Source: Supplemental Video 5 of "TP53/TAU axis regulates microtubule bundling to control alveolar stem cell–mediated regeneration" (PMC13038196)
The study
The authors culture mouse alveolar type 2 cells (AT2s, small and cuboidal) on fibronectin, where they can differentiate into large, thin type 1 cells (AT1s), and study microtubules and their regulators during this change.

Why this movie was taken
It is part of the test of the transcription factor TP53. AT2s came from tamoxifen-treated Sftpc-creER R26-tdT Trp53 fl/fl mice, so Trp53 is deleted in AT2s. They were infected with EB1-EGFP lentivirus, plated on a fibronectin-coated glass-bottom dish and imaged live on days 7 and 14. EB1-EGFP (shown in white) marks growing microtubule plus ends, seen as moving comets. The file carries no label; from the order of the videos this is probably day 14, with Video 4 being day 7, but this is not certain. Single panel, one channel. Imaging was at 1.5 s intervals; 91 frames would be about 2.25 min if each frame is one time point. No printed clock or scale bar.

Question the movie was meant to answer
Where, in which directions and how steadily do microtubule plus ends grow in cells lacking TP53?

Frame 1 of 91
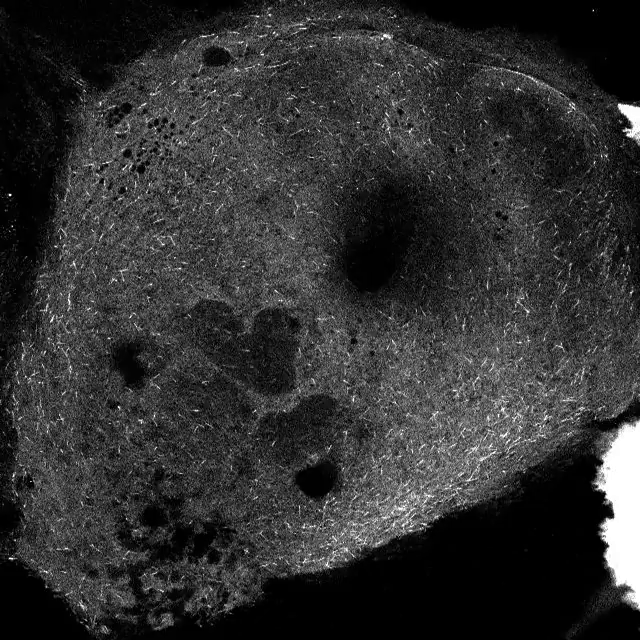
This Trp53-deleted alveolar cell is building microtubules throughout a very broad, thin cytoplasm, far from the compact cuboidal form of an AT2. Microtubules grow by adding GTP-tubulin at their plus ends. EB1 binds the newly added lattice and leaves as it matures, so each short EB1-EGFP streak marks a polymerising tip, while shrinking or paused microtubules are largely unseen. The haze between streaks is mostly unbound EB1-EGFP in the cytosol.

Hundreds of tips are growing at once. They crowd about twice as densely along the margin facing the cell-free gap and along the flank far from the saturated neighbour as in the interior, and many there lie nearly parallel to the edge; interior tips point in mixed directions. No single radial focus stands out, so growth probably starts from many sites, though a still frame cannot show polarity or origin. The lobed, EB1-poor areas are probably one misshapen nucleus or several nuclei, and the smaller round voids are probably vacuoles, lipid droplets or lamellar bodies. The largest EB1-free area, soft-rimmed and apart from the nuclei, is probably a big vacuole or a place where the cell lifts out of the optical plane. The saturated neighbour probably expresses far more EB1-EGFP, hiding any comets.

In other work, TP53 promotes AT1 differentiation. Spreading alone does not establish AT1 identity, so the movie tests whether plus ends here grow along steady, aligned paths or wander, without a control in view.

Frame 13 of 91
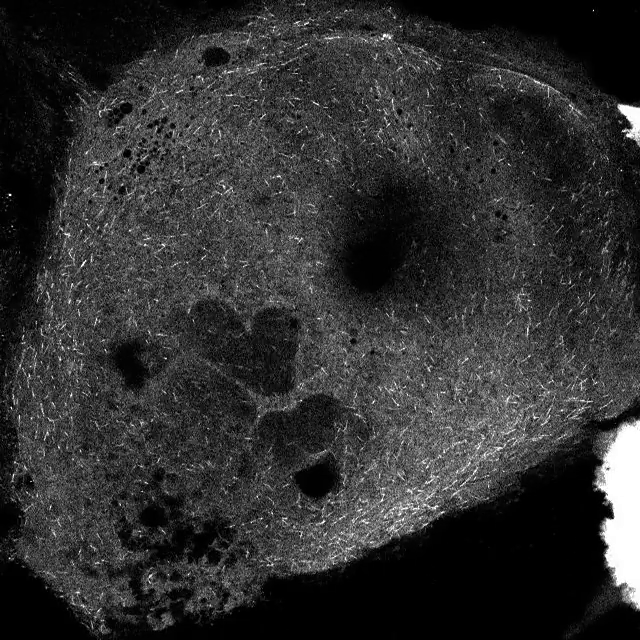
Microtubules keep polymerising across the whole cell while its outline and nuclei hold still, so over roughly 18 s tips advance inside a stable shape. Individual EB1 streaks can be followed for several frames, mostly moving along their own long axis as growing ends do. Around the nuclei they head inward and outward about equally, but farther out about two thirds grow away from the nuclei, so the array has an outward bias without a single focus. Along the gap-facing margin, most edge-parallel tips run toward the corner beside the saturated neighbour. Existing microtubules, cortical actin or the boundary itself probably guide them.

That margin looks more continuous because about a quarter more streaks are visible there while each lengthens only by about a tenth. Crowding and a small focus change explain this more simply than faster growth.

In the interior toward the neighbour, a compact knot of EB1 streaks persists at one site. It is probably a local nucleation site, perhaps a centrosome or non-centrosomal organiser, though too few tips can be followed there yet to show outward growth. The flank nearest the neighbour begins to dim while the far flank does not, so that thin region is probably leaving the focal plane.

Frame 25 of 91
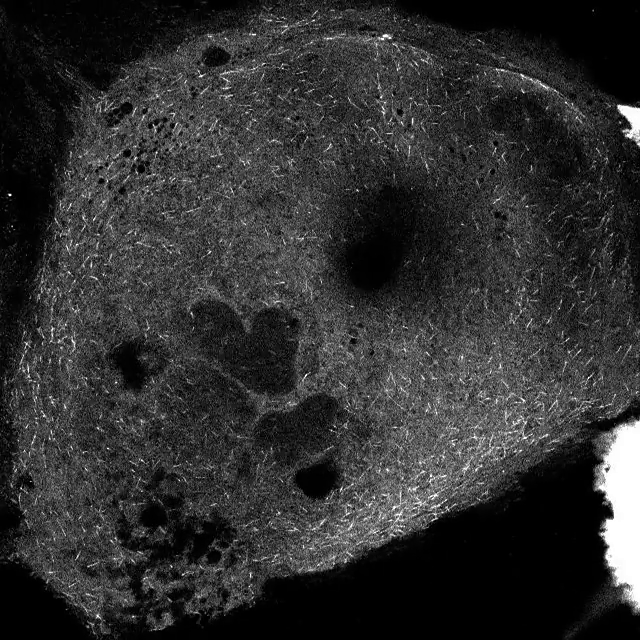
Over these 18 s the cell keeps replacing its growing tips without adopting a new growth direction: about three quarters of the tips away from the nuclei grow outward, the gap-facing margin stays mostly edge-aligned, and the outline and nuclear lobes hold still. A microtubule keeps its EB1 streak only while it grows, since EB1 leaves as GTP is hydrolysed. About a quarter of the tips tracked at the start of the interval can still be followed at its end, so most of the set is new, and the constant pattern probably reflects lasting guidance by older microtubules or cortical actin. The near-continuous look of the gap-facing margin is gone, although tips there are no fewer.

The compact interior knot opens out. One tip leaves it toward the neighbour and another grows away toward the gap, while the number of growing tips around the site does not fall. This supports local nucleation, with its microtubules growing away, though a chance crossing of paths remains possible with so few tips.

The flank nearest the neighbour keeps dimming without losing tips, and the nuclear edges sharpen slightly, as a slow focus change would produce.

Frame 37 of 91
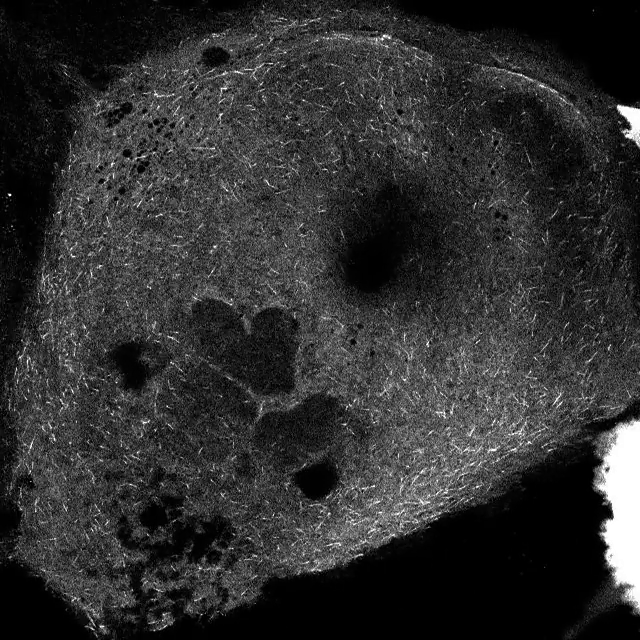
The cell holds its microtubule growth in a steady state: tips are continually replaced, yet after about 54 s their regional density, orientation and outward bias are much the same. Its outline, nuclear lobes and vacuole-like voids also stay in place, so this growth is probably maintaining and exploring the existing array rather than driving a shape change.

Near the gap-facing margin, the outermost tips run along the edge, mostly toward the corner beside the saturated neighbour, while those slightly deeper cross at many angles. This suggests that guidance is strongest at the cortex, probably from actin or older microtubules, and weakens inward. The curved margin opposite the gap shows similar guidance, with streaks following its curve. The continuous arcs that stay there are probably bundles or a thickened fold, since single comets would move on.

Tips keep emerging around the interior knot toward the neighbour, and one continues to grow away from it, so repeated local nucleation remains plausible. The flank nearest the neighbour has lost nearly a quarter of its EB1 signal while the far flank has lost none, and the nuclei grow sharper; the focal plane is probably shifting relative to that thin region.

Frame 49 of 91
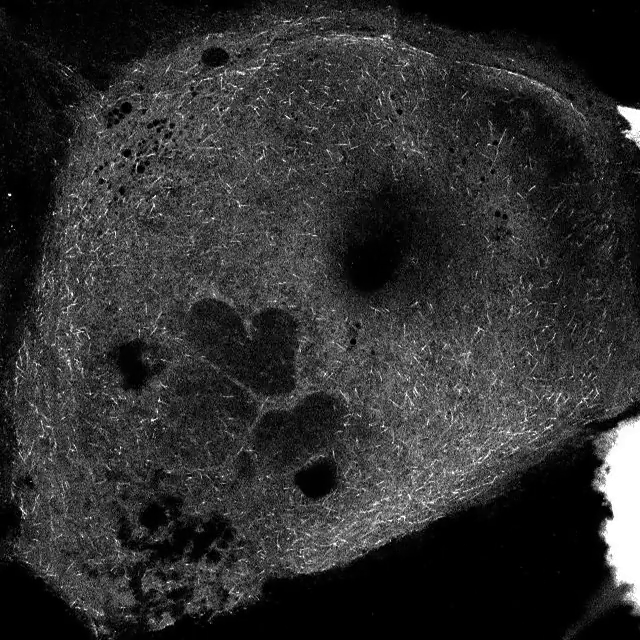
The cell's growing plus ends are still replaced without reorganising the array, now over about 72 s, so steady turnover remains the best reading. Toward the neighbour's end of the gap-facing margin, just inside the edge-parallel band, short EB1 streaks stand at steep angles to the edge, and tips there are more numerous by the end of the interval. They lie beside, rather than within, the aligned tips, which supports guidance that acts over a narrow cortical zone. About a third of the moving tips in this inner zone are steep. In this interval about two in three of those grow toward the margin and the rest away from it, so the zone is not simply a stream arriving at the cortex; whether arriving tips turn or stop there is not resolved.

Around the nuclei, a thin bright seam persists between EB1-poor lobes, probably cytoplasm squeezed between nuclei or nuclear folds. Streaks also overlie the paler lobe beside it, so microtubules probably grow in the thin cytoplasm above or below the nucleus. Tips at the outer edge of the flank nearest the neighbour are now fewer as that flank dims, while the nuclei keep sharpening, so focus drift probably hides them.

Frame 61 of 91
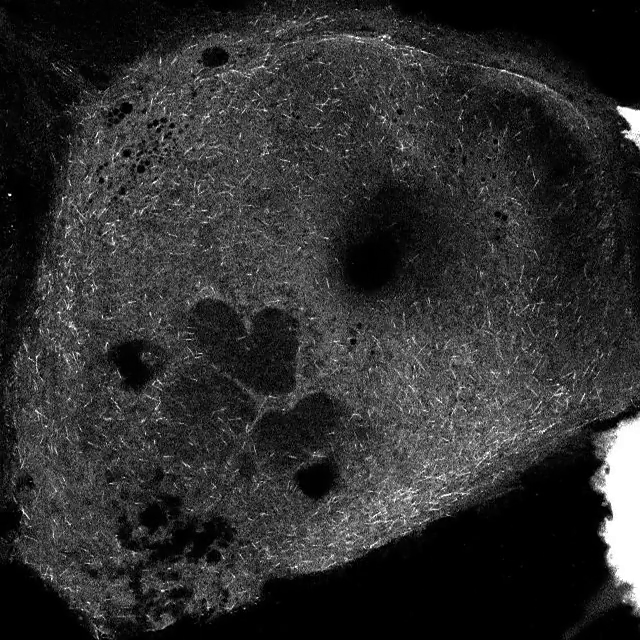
The cell is still swapping one set of growing plus ends for another without reorganising, now over about 90 s. Its outline and nuclear lobes hold, and the crowded gap-facing margin keeps mostly edge-aligned tips, most still running toward the corner beside the neighbour. Just inside it, steeply angled tips persist through successive sets as about a third of those moving, which makes a chance grouping unlikely. They grow both toward and away from the edge, so microtubules of opposite polarity probably overlap there.

Outside the crowded band, the cell has a dim fringe with few clear EB1 streaks. Plus ends probably turn or stop growing before this outermost strip, perhaps because cortical actin excludes them, but the fringe could also be too thin or slightly out of focus to show its tips.

The interior site toward the neighbour no longer has a compact knot, but tips are about as numerous around it as before, so growth there continues in a looser form. In the void beside the nuclear lobes, the EB1-containing patch on its rim becomes more sharply outlined as the void darkens; it was there from the start, and is probably cytoplasm bulging into the void. The flank nearest the neighbour has lost about a third of its signal.

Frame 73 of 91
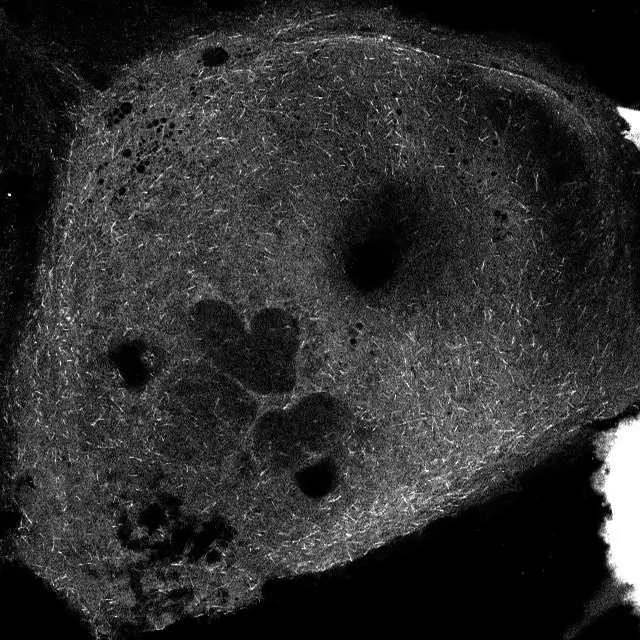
The cell's microtubule ends are still polymerising and being replaced within the same regional pattern, now over about 108 s. Edge-parallel growth is not confined to the gap-facing margin: along the flank far from the saturated neighbour, about two thirds of moving tips also run close to the boundary, as they have throughout. There they diverge, most growing along the edge away from the level of the nuclei in either direction, so even edge-guided tips keep the outward bias. This fits a cortical guidance rule around much of the cell, probably set by actin or older microtubules, rather than one polarised axis.

Near the neighbour's end of the gap-facing margin, steeply angled tips recur, though scattered, and still grow both toward and away from the edge, so any local rule there is loose.

The dim fringe shows faint, edge-parallel texture, which weakens my suggestion that plus ends are excluded from it. The nuclear seam dims slightly but remains clearly brighter than the lobes on either side, and the EB1-containing patch in the void beside them stays. More small voids become visible while the flank nearest the neighbour dims further, so the slow focus change probably continues.

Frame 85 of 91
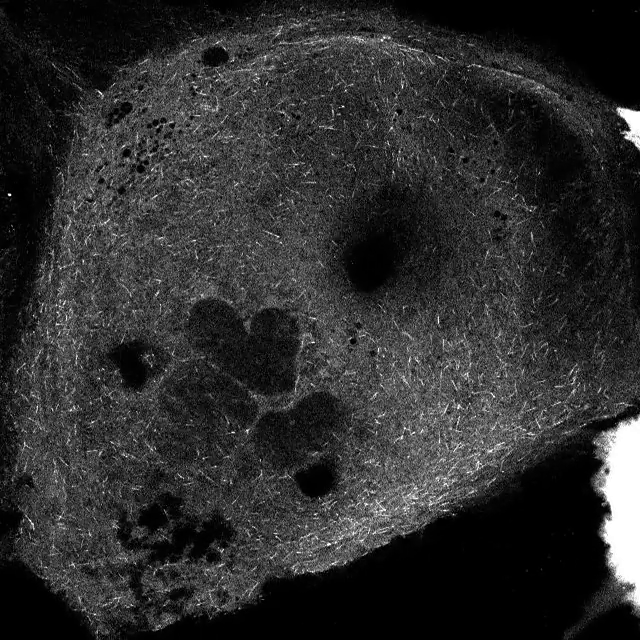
The cell continues to replace its growing microtubule ends without reorganising the array, now over about 126 s. Near the neighbour's end of the gap-facing margin, EB1 streaks still follow the tapering edge, most growing toward that end, while steeper tips lie just inside it and run both ways. Fresh sets of tips keep repeating this arrangement, which favours lasting local guidance.

The nuclear lobes are more sharply outlined and slightly broader, continuing a gradual change seen since the start, and the seam and the patch in the neighbouring void remain. EB1 streaks still overlie the lobes in similar numbers. Over the same period the flank nearest the neighbour has lost about half its EB1 signal and roughly half the tips at its outer edge, while the far flank is unchanged. A slow focal shift, with the optical plane passing more through the nuclei and leaving the thin near flank, explains this better than nuclear swelling or local loss of growth.

The separate outlines strengthen the case for several nuclei, but deep folds in one remain possible. In other cells, p53 halts proliferation after failed cytokinesis (PMC5287111); whether its loss contributed here is a guess.

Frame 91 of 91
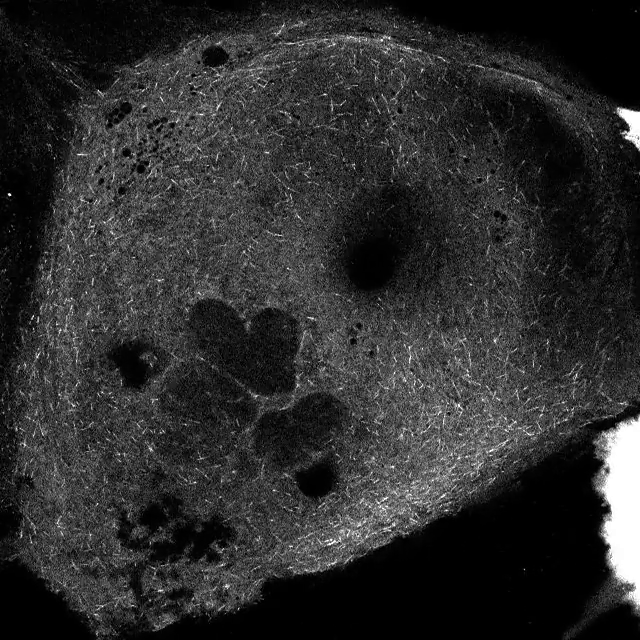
The cell ends the movie still replacing its growing microtubule tips within an unchanged pattern, over about 135 s in all. Between the nuclei and the neighbour's end of the gap-facing margin, successive sets of EB1 streaks often stand steeply to the edge, with others crossing them, while tips at the margin are edge-aligned. The steep tips extend well into the interior and grow toward and away from the edge in equal numbers, so growth there is loosely ordered with mixed polarity. Older microtubules probably guide it; the cortex may redirect or stop the tips that arrive.

At the interior site toward the neighbour only scattered tips remain, so a lasting compact organiser is unsupported, although tips near it have tended to grow away. The nuclear lobes and seam hold steady.

The cell therefore sustains widespread plus-end growth, aligned at its margins and less ordered inside, with about three quarters of the tips beyond the nuclear region still growing outward. Typical tip speed shows no clear rise or fall after about the first 20 s, but without a scale it cannot be given in micrometres per second. Without a matched control none of this pattern can be assigned to TP53 loss.

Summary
The cell continually rebuilds its microtubules inside a stable, broad, thin body. EB1-EGFP binds newly polymerised plus ends and leaves as the lattice matures, so its streaks show growth but not the whole array. Hundreds of tips are present throughout, about twice as dense along the margin facing the cell-free gap and along the flank far from the saturated neighbour as in the interior. Over about 135 s, if each frame is 1.5 s, successive sets of tips replace one another while the outline and nuclear lobes hold; about a quarter can still be followed after 18 s. Near the nuclei tips head inward and outward about equally, but farther out about 70% grow outward. At the margins most follow the edge; inside they are less ordered, and about a third of the moving tips inside the gap-facing margin are steep to it from the start. Older microtubules and cortical actin probably guide this pattern. A compact knot of tips in the interior toward the neighbour opened out within about 40 s; tips near it tended to grow away, but no lasting organiser is established. The flank nearest the neighbour dimmed steadily from the start, by about half, and its outer tips became fewer, while the nuclei sharpened and the far flank did not change; this is probably focus drift.

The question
The movie answers most of the question for the population. Where: throughout the cytoplasm, most densely along the gap-facing margin and the far flank (frames 1, 13, 37, 61 and 85). Directions: outward on balance, about 70% beyond the nuclear region in every part of the movie, and edge-parallel at the margins, where about three quarters of edge-parallel tips on the gap-facing margin run toward the corner beside the neighbour. Steep tips just inside that margin grow both toward and away from it. Steadiness: the pattern and typical tip speed show no clear trend after about the first 20 s, and roughly 60% of the longest-followed tips end within 30° of their starting direction, though crowding causes some tracking swaps. Speed in micrometres per second needs a scale, and lifetimes are only lower bounds. A cell in the paper's second video sends about 90% of its tips outward in its outer cytoplasm, and the TP53-deleted cell of Video 4 about 60–77%. The second video's genotype and day are not confirmed here and these are single cells, so the weaker outward bias cannot be attributed to TP53 loss.

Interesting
1. Three or so EB1-poor nuclear lobes are separated by a persistent seam. They could be several nuclei after failed division or fusion, or one deeply folded nucleus. The cell in Video 4, also TP53-deleted, appears to have about four separate nuclei, which favours several here. I am moderately confident they are nuclear, but unsure of their number. DNA and lamin staining in three dimensions, with ploidy measurement and lineage imaging, would separate these.

2. Steep tips inside the gap-facing margin grow both toward and away from it, next to edge-parallel tips in a narrow cortical zone that mostly run one way. Microtubules of opposite polarity could overlap there, with the cortex turning or stopping those that arrive. I am fairly sure of the arrangement and directions, but not the mechanism. Faster comet imaging with labelled actin and tubulin, before and after mild actin disruption, would test it.

3. EB1-poor round bodies cluster in two peripheral regions, with a few larger ones elsewhere. They could be retained lamellar bodies, lipid droplets or stress vacuoles, so they might show incomplete loss of AT2 character. I am confident of the clusters, but not their identity. ABCA3, neutral-lipid and LAMP1 labelling, compared with TP53-intact cells, would test this.

